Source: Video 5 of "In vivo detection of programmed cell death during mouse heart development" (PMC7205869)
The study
The authors made mouse embryonic stem cells and a mouse line that express a secreted human Annexin V fused to YFP (sA5-YFP) under the ubiquitous CAG promoter, and use them to look for programmed cell death in culture and in embryos, mainly in the developing heart.

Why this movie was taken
It tests the reporter by live imaging of the heart region of a transgenic E9 embryo, dissected from the uterus and yolk sac and held in low-melting agarose in culture medium at 37 °C and 5% CO2. Green is sA5-YFP, which binds phosphatidylserine exposed on the outer membrane of dying cells; unbound reporter can give weak background. Grey is transmitted light. Red is probably the autofluorescence channel (not labelled in the frames). Single panel, inverted confocal microscope, 10× air objective, z-stacks with 4–6 µm slices, apparently shown as a maximum projection; one frame every 10 min for about 20 h (clock printed). Scale bar 100 µm.

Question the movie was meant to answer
Where and when does the sA5-YFP signal change in the embryonic heart region during culture, and what happens to individual labelled cells over time?

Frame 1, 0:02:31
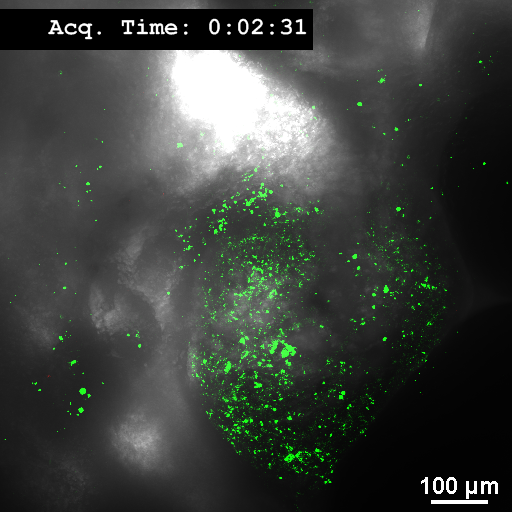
The heart of an E9 mouse embryo is a looping tube of contractile myocardium lined by endocardium, with extracellular matrix between them, still growing and remodelling into chambers and outflow tract. Some cell death normally accompanies this shaping. In a dying cell, caspases activate scramblases and disable flippases, so phosphatidylserine moves to the outer membrane leaflet, where it marks the cell for engulfment by neighbours or phagocytes. Here the embryo's own cells secrete sA5-YFP, which binds that exposed lipid in the presence of calcium; the experiment asks where this exposure arises and how long each labelled cell persists.

At the start of imaging the heart already carries extensive label. Puncta crowd the rounded, looped bulge, probably the ventricular region and neighbouring segments, and larger clumps form an arc along its upper border. The outflow tract region, on the far side of the strongly transmitting tissue, and the left flank hold only scattered spots. Most puncta are a few micrometres across, smaller than whole cells, which suggests apoptotic fragments, membrane patches or reporter taken up by cells; clumps tens of micrometres wide could be groups of dying cells. One frame cannot separate developmental death from dissection damage, which also exposes phosphatidylserine, or from brief exposure on living cardiac cells. Persistence or clearance of individual spots should help.

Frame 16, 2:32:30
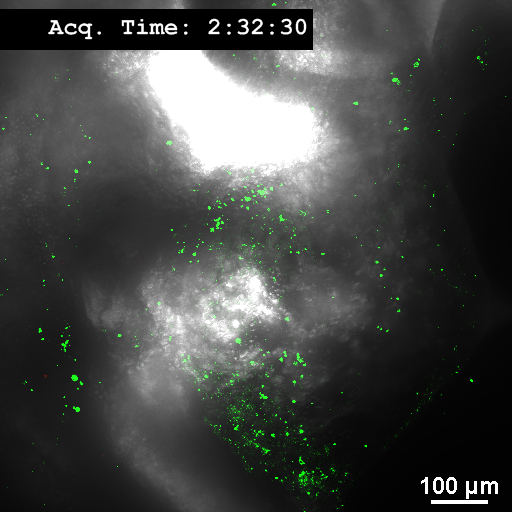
The heart loses much of its sA5-YFP label over these two and a half hours, and the small puncta go first. Labelled area falls by about 85% in the central bulge and in the lobe on its right flank, most of it within 80 minutes, but by only about a third in the lower lobe. The large central clump shrinks to a few separate spots, while much of the clumped arc, the lower tip and several left-flank spots persist. That uneven loss argues against bleaching alone.

Fragments may be engulfed by neighbouring cells, where green fluorescent reporters dim in acidic phagosomes [PMC7612538]. Living cells that exposed phosphatidylserine briefly during dissection could instead restore their membrane asymmetry, since reversible exposure is known in viable cells [PMC3610303]; neither is resolved here. The heart's edge also moves outward by roughly 40–50 µm, so swelling, settling or movement out of the imaged depth may explain part of the loss.

Against this decline, the outflow tract region gains a newly labelled cell. From about 0:42 faint dots assemble in place into a rim about 10 µm across, which strengthens over the next hour and remains at 2:32. A rim of that size fits sA5-YFP coating the surface of one dying cell, while smaller labelled clumps lie nearby.

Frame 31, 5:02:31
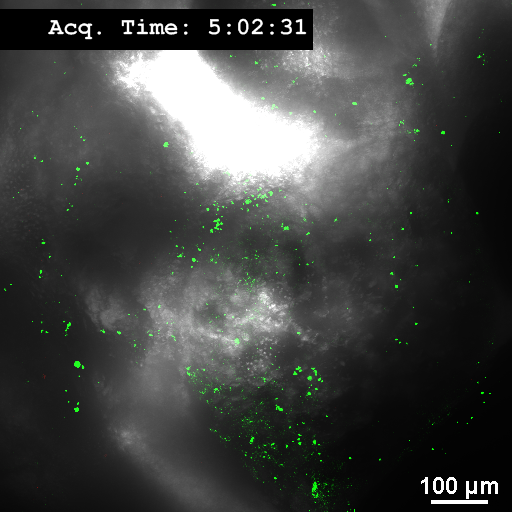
The heart now clears label much more slowly, and what remains is mostly the longer-lived population. Over these two and a half hours, fine puncta thin further in the lower lobe and along the heart's outer edge, while the compact clumps in the upper arc and at the lower tip remain recognisable. Several spots on the left flank also persist, so some sA5-YFP-positive material lasts for hours. It probably consists of dead cells or debris awaiting removal, or reporter retained inside phagocytes; persistence alone does not show that phosphatidylserine is still exposed. The cell outlined in the outflow tract region has a shorter course: its rim weakens from about 3:20 and only a few small spots are left by 5:02, some four hours after it appeared, as expected if it fragments or is cleared, though loss of depth is possible.

The tissue keeps deforming: groups in the lower lobe and along the right flank shift outward by roughly 20–40 µm, whereas the upper arc stays nearly fixed. Spots must therefore be followed through this drift before a disappearance is called clearance. The central tissue gradually scatters less light and looks more granular, and a few faint puncta become visible there late on. These could be new exposure or material brought into view; there is no clear new wave of death.

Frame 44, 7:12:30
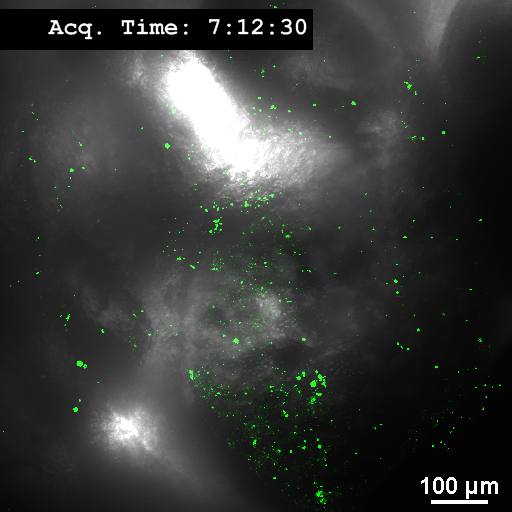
The heart's net loss of sA5-YFP has stopped, reaching its low point at about 6:20, and local gains now appear. The strongest is in the lower lobe, where the cluster beside the central tissue, left over from the large clump present at the start, roughly doubles its labelled area. Fine puncta also increase by about half across the central tissue, extending the faint signal noted earlier, and more spots appear along the right flank. The cluster may reflect new phosphatidylserine exposure or gathering of already labelled fragments. Scattered new deaths under culture stress could produce all these gains, but so could movement of labelled tissue into the imaged depth.

Long-lived material persists alongside this: the clump in the upper arc stays recognisable and nearly fixed, while the lower-tip clump moves outward by about 15 µm. Some spots outside the heart also remain, whereas a group on the left flank fades, so removal probably continues there. The large change in transmitted light suggests altered tissue thickness or position; spots emerging as the saturated strip recedes may simply have been masked, and should not be counted as new deaths.

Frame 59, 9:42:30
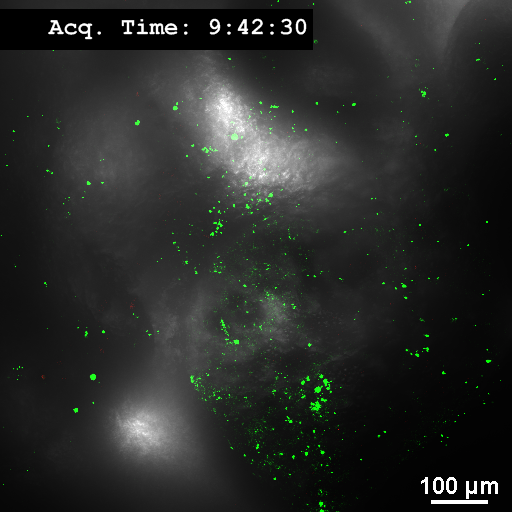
The heart now shows slow, local turnover of labelled material rather than a tissue-wide wave of phosphatidylserine exposure. The largest gain is in the lower-lobe cluster, whose labelled area grows by a further half: at its lower side, faint dots thicken from about 7:40 into a dense group roughly 20 µm across. Since the older pieces beside it do not shrink, one or more cells newly exposing phosphatidylserine fits better than a simple regrouping of old fragments, although material moving into depth cannot be excluded. Fine label elsewhere in the lower lobe thins, so gain and removal continue side by side. In the central tissue, a short row of sA5-YFP puncta roughly 30–40 µm long emerges from about 8:40 beside a spot that has persisted throughout the interval. A dying cell breaking into fragments along its length could produce it, as could debris lining a tissue boundary.

Outside the heart, a paired cluster on the left flank rounds into one compact body about 10 µm across, consistent with fragments packing together, possibly inside a phagocyte. This tissue also drifts toward the heart by about 25–35 µm, while the right flank moves outward, so the tissue is still deforming. The large spot and small group emerging within the fading bright strip were probably masked before, and are weak evidence of new death.

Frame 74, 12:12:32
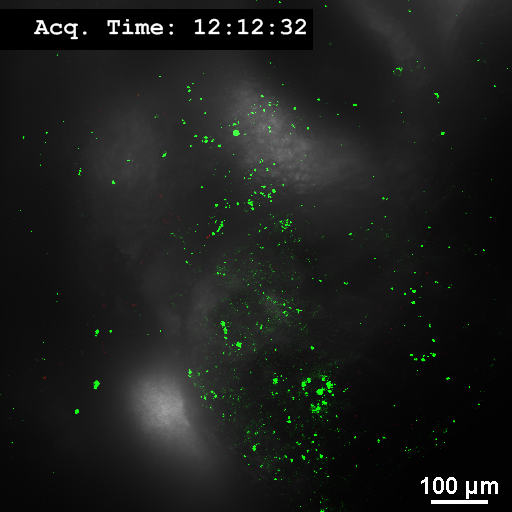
The heart is still turning over labelled material locally, with further candidates for new phosphatidylserine exposure. At the right end of the upper arc, away from the strongly transmitting tissue, a few faint puncta give way after about 11:20 to a group roughly 25 µm across. This fits one or a few cells dying and fragmenting, although labelled tissue drifting into depth is possible. In the outflow tract region, faint dots trace a ring about 15 µm wide from about 11:30 and the ring fills in over the next half hour, as expected if sA5-YFP progressively coats the surface of a single dying cell.

Older label has varied fates. The central row persists and coarsens into thicker pieces, probably fragments packing together, while the bright lower-lobe cluster stays put and gains little more. A spot in the tissue left of the upper arc drifts about 35 µm toward the heart, then fades in the last half hour, through clearance or loss of depth. The compact left-flank body becomes irregular again, so its rounding was not a final state. The lower-tip clump has largely drifted out of view, so its loss is not clearance.

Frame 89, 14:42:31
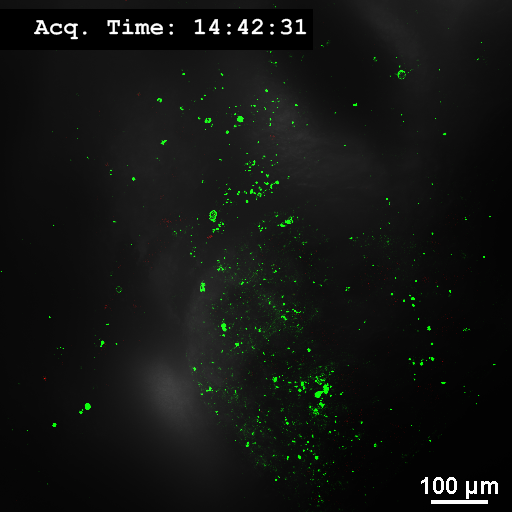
More individual cells become outlined by newly exposed phosphatidylserine. Beside the left end of the upper arc, a ring about 15–20 µm across can be traced faintly from about 12:30, is clear by 13:02 and lasts to the end of the interval; a fainter, smaller one appears in tissue left of the heart by 14:12. Cell-sized outlines fit sA5-YFP coating whole dying cells, and appearance in place favours new exposure over drift. The ring in the outflow tract region remains round after about 3 h, so a labelled cell can stay intact for hours without fragmenting or being cleared. At the heart's left edge a hollow oval appears at about 14:02 and becomes a more solid elongated body by 14:42, probably another dying cell, though movement into depth is possible.

Older label keeps compacting: the central row shortens into one body and the group at the right end of the upper arc condenses, while the lower-lobe cluster holds its labelled area. Fragments probably pack together or gather inside phagocytes, which are not visible. The spot left of the upper arc that had faded shines again from about 13:20, so its loss was more likely a change of depth than clearance. The left-flank body rounds again while drifting about 40 µm.

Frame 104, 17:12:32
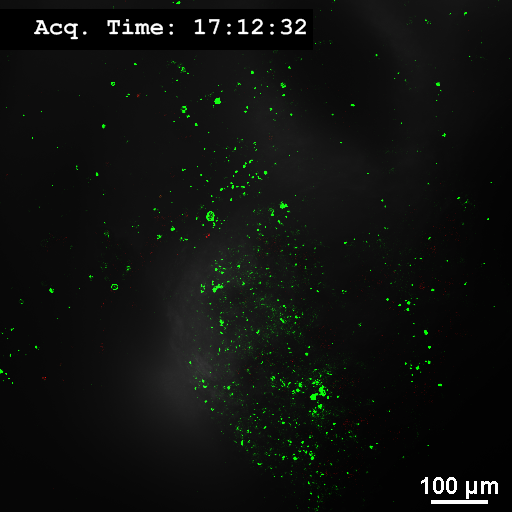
The labelled cells now show different lifetimes. The ring beside the left end of the upper arc remains cell-sized after about 4 h, while the smaller one left of the heart becomes more distinct as sA5-YFP outlines it more strongly, supporting a whole cell with lasting phosphatidylserine exposure. The older ring in the outflow tract region instead weakens from about 15:32, about 4 h after it appeared, and leaves only scattered puncta, consistent with fragmentation or clearance, although loss of depth is possible. The elongated body at the heart's left edge breaks into dimmer pieces, and by 17:12 a group about 25 µm wide lies just inside it: probably another dying cell, or gathered debris.

The surrounding tissue spreads outward, quickly until about 16:02 and then more slowly. Spots left of the upper arc move up to about 100 µm while the arc's ring hardly moves, so this is tissue deformation rather than a whole-embryo shift. The left-flank body is carried out of view, so its fate is unknown. The lower-lobe cluster persists, again without a tissue-wide wave of death.

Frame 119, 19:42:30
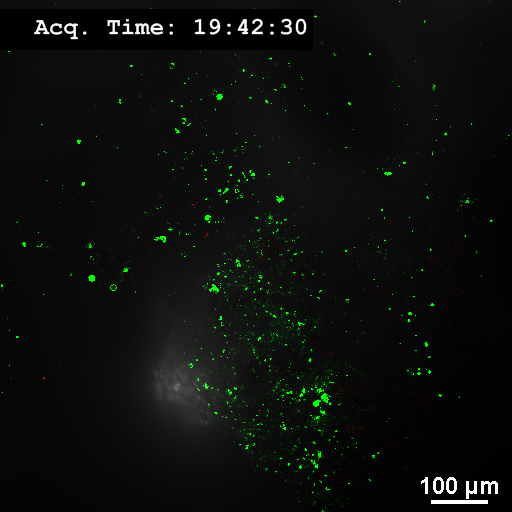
Labelled cells now show a later step: whole-cell outlines collapse abruptly into compact bodies. The ring beside the left end of the upper arc stays open until 18:02, roughly 5 h after it formed, and by 18:12 is a dense body about 10 by 15 µm. A second ring, about 16 µm wide, appears in the tissue to its left around 18:00, beside an older spot, and collapses between 19:02 and 19:12, so this stage can last only about an hour. Change within ten minutes after hours of stability suggests a discrete event. Final shrinkage or blebbing could do this, as could engulfment, with no phagocyte visible. Another possibility is secondary necrosis, in which uncleared apoptotic cells become permeable [PMC8720079]; sA5-YFP could then reach phosphatidylserine inside. A membrane-permeability marker would be needed to tell.

The smaller ring left of the heart stays open after more than 5 h, while a faint spot beside it brightens into a solid body by about 18:02. Farther left, more cell outlines appear: one about 15 µm wide forms beside a small compact body by 18:32 and both are being carried out of view by 19:12, and another of about 12 µm, clear from about 18:42, persists. In the outflow tract region a group of fragments brightens from about 17:22 and then condenses, probably another death. The heart-edge group tightens, and the lower-lobe cluster persists. Phosphatidylserine exposure thus remains scattered and asynchronous, with no tissue-wide wave by the end.

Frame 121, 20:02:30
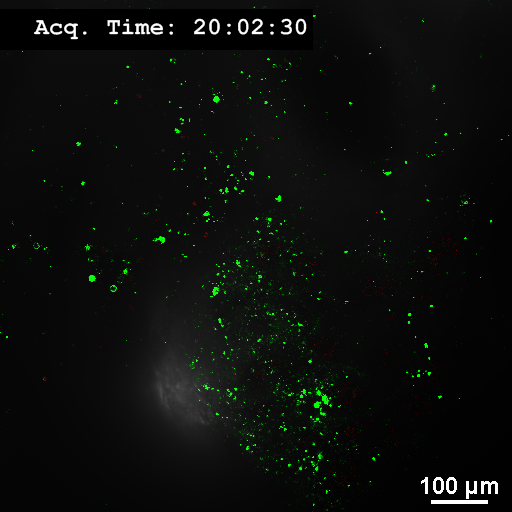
Labelled cells continue their separate fates in these last 20 minutes, with no new wave of phosphatidylserine exposure. The small ring left of the heart still outlines a whole cell, more than 5.5 h after it appeared, and the solid body beside it stays compact. The group at the heart's left edge draws into a narrower, denser body, probably as fragments pack together. By contrast, the body left by the collapsed ring beside the upper arc becomes smaller and irregular, as if breaking up or being removed, although a slight change of depth could do the same.

At the far left, one spot moves outward by nearly 20 µm and weakens, while the ring beside it stays open and shifts only a few micrometres, so the tissue there is still deforming unevenly. The lower-lobe cluster barely changes. Over the whole culture, the early loss of fine label gave way to scattered, asynchronous exposure and lasting debris. The movie supports sA5-YFP as a reporter of single-cell events, but cannot separate developmental death from culture stress.

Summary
A dying cell loses membrane asymmetry and exposes phosphatidylserine. The embryo's secreted sA5-YFP binds this lipid, marking the cell until it is cleared, degraded or the signal is lost. At 0:02 the heart is densely covered with small puncta and larger clumps. Most fine label in the central bulge and right flank disappears by 2:32, fastest in the first 80 minutes or so, while many clumps and some spots outside the heart persist. This is consistent with clearance of fragments or membrane repair after dissection, although tissue movement also contributes. During the same period a single cell in the outflow tract region becomes outlined, at 0:42–1:12, and is reduced to small spots by 5:02.

Total label is lowest at about 6:20, at roughly a third of its starting area, and recovers to about half by 18:12. The lower-lobe cluster, a remnant of an initial clump, roughly triples in labelled area between 5:02 and 9:42 and then persists. Fine puncta return to the central tissue without regaining the initial density. From about 11:20, scattered groups and cell-sized rings appear in the outflow tract region, beside the upper arc and left of the heart. Two rings collapse into compact bodies within ten minutes, one about 5 h after forming and one after about an hour, while another stays open to 20:02. Phagocytes, caspase activity, membrane integrity and cell identity are not visible.

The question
The movie answers the question partly. In the heart, sA5-YFP falls sharply from 0:02 to 2:32, falls more slowly to about 6:20, then partly returns by 12:12 and 17:12. New label appears asynchronously in the lower-lobe cluster, at the upper arc, the heart's left edge, the right flank, the outflow tract region and tissue left of the heart. The authors describe increasing label in ventricle, epicardium and outflow tract; here the local gains are clear, but the net change over the heart is first a loss. Individual fates are clearest in the rings: the one beside the arc is open at 18:02 and compact at 18:12, two in the outflow tract region fade after about 4 h, and the small one left of the heart is open at 17:12 and 20:02. Fine puncta cannot be followed through deformation and depth changes. Nor can the movie separate developmental death, dissection damage and culture stress, or show engulfment.

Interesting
1. Phosphatidylserine-positive cells have very different lifetimes: one ring collapses in about an hour, another stays open for more than 5.5 h, and collapse, when it comes, takes less than ten minutes. Delayed engulfment, final shrinkage or membrane rupture in secondary necrosis could explain this. I am fairly confident of the difference and the abruptness, not of the cause. Test with faster imaging, a caspase reporter, a membrane-permeability dye and labelled macrophages.

2. The heart regains fine label after losing it. Late culture stress, failing clearance or renewed developmental death are possible, as is tissue moving into depth. Fading transmitted light explains little of the regain in the central tissue, and the right flank regains some label where the background was always dark. I am moderately confident of the regain. Compare caspase inhibition and altered oxygen, and stain uncultured embryos of matching stages for cleaved caspase-3.

3. Signal in the probable autofluorescence channel becomes more widespread late, in the right flank and beside the lower lobe (17:12, 20:02), often without coincident sA5-YFP. It could be phagolysosomal residue, stressed cells or blood. Confidence is low, as the channel is unlabelled. Test by spectral imaging of non-transgenic littermates and staining for lysosomes and erythroid cells.

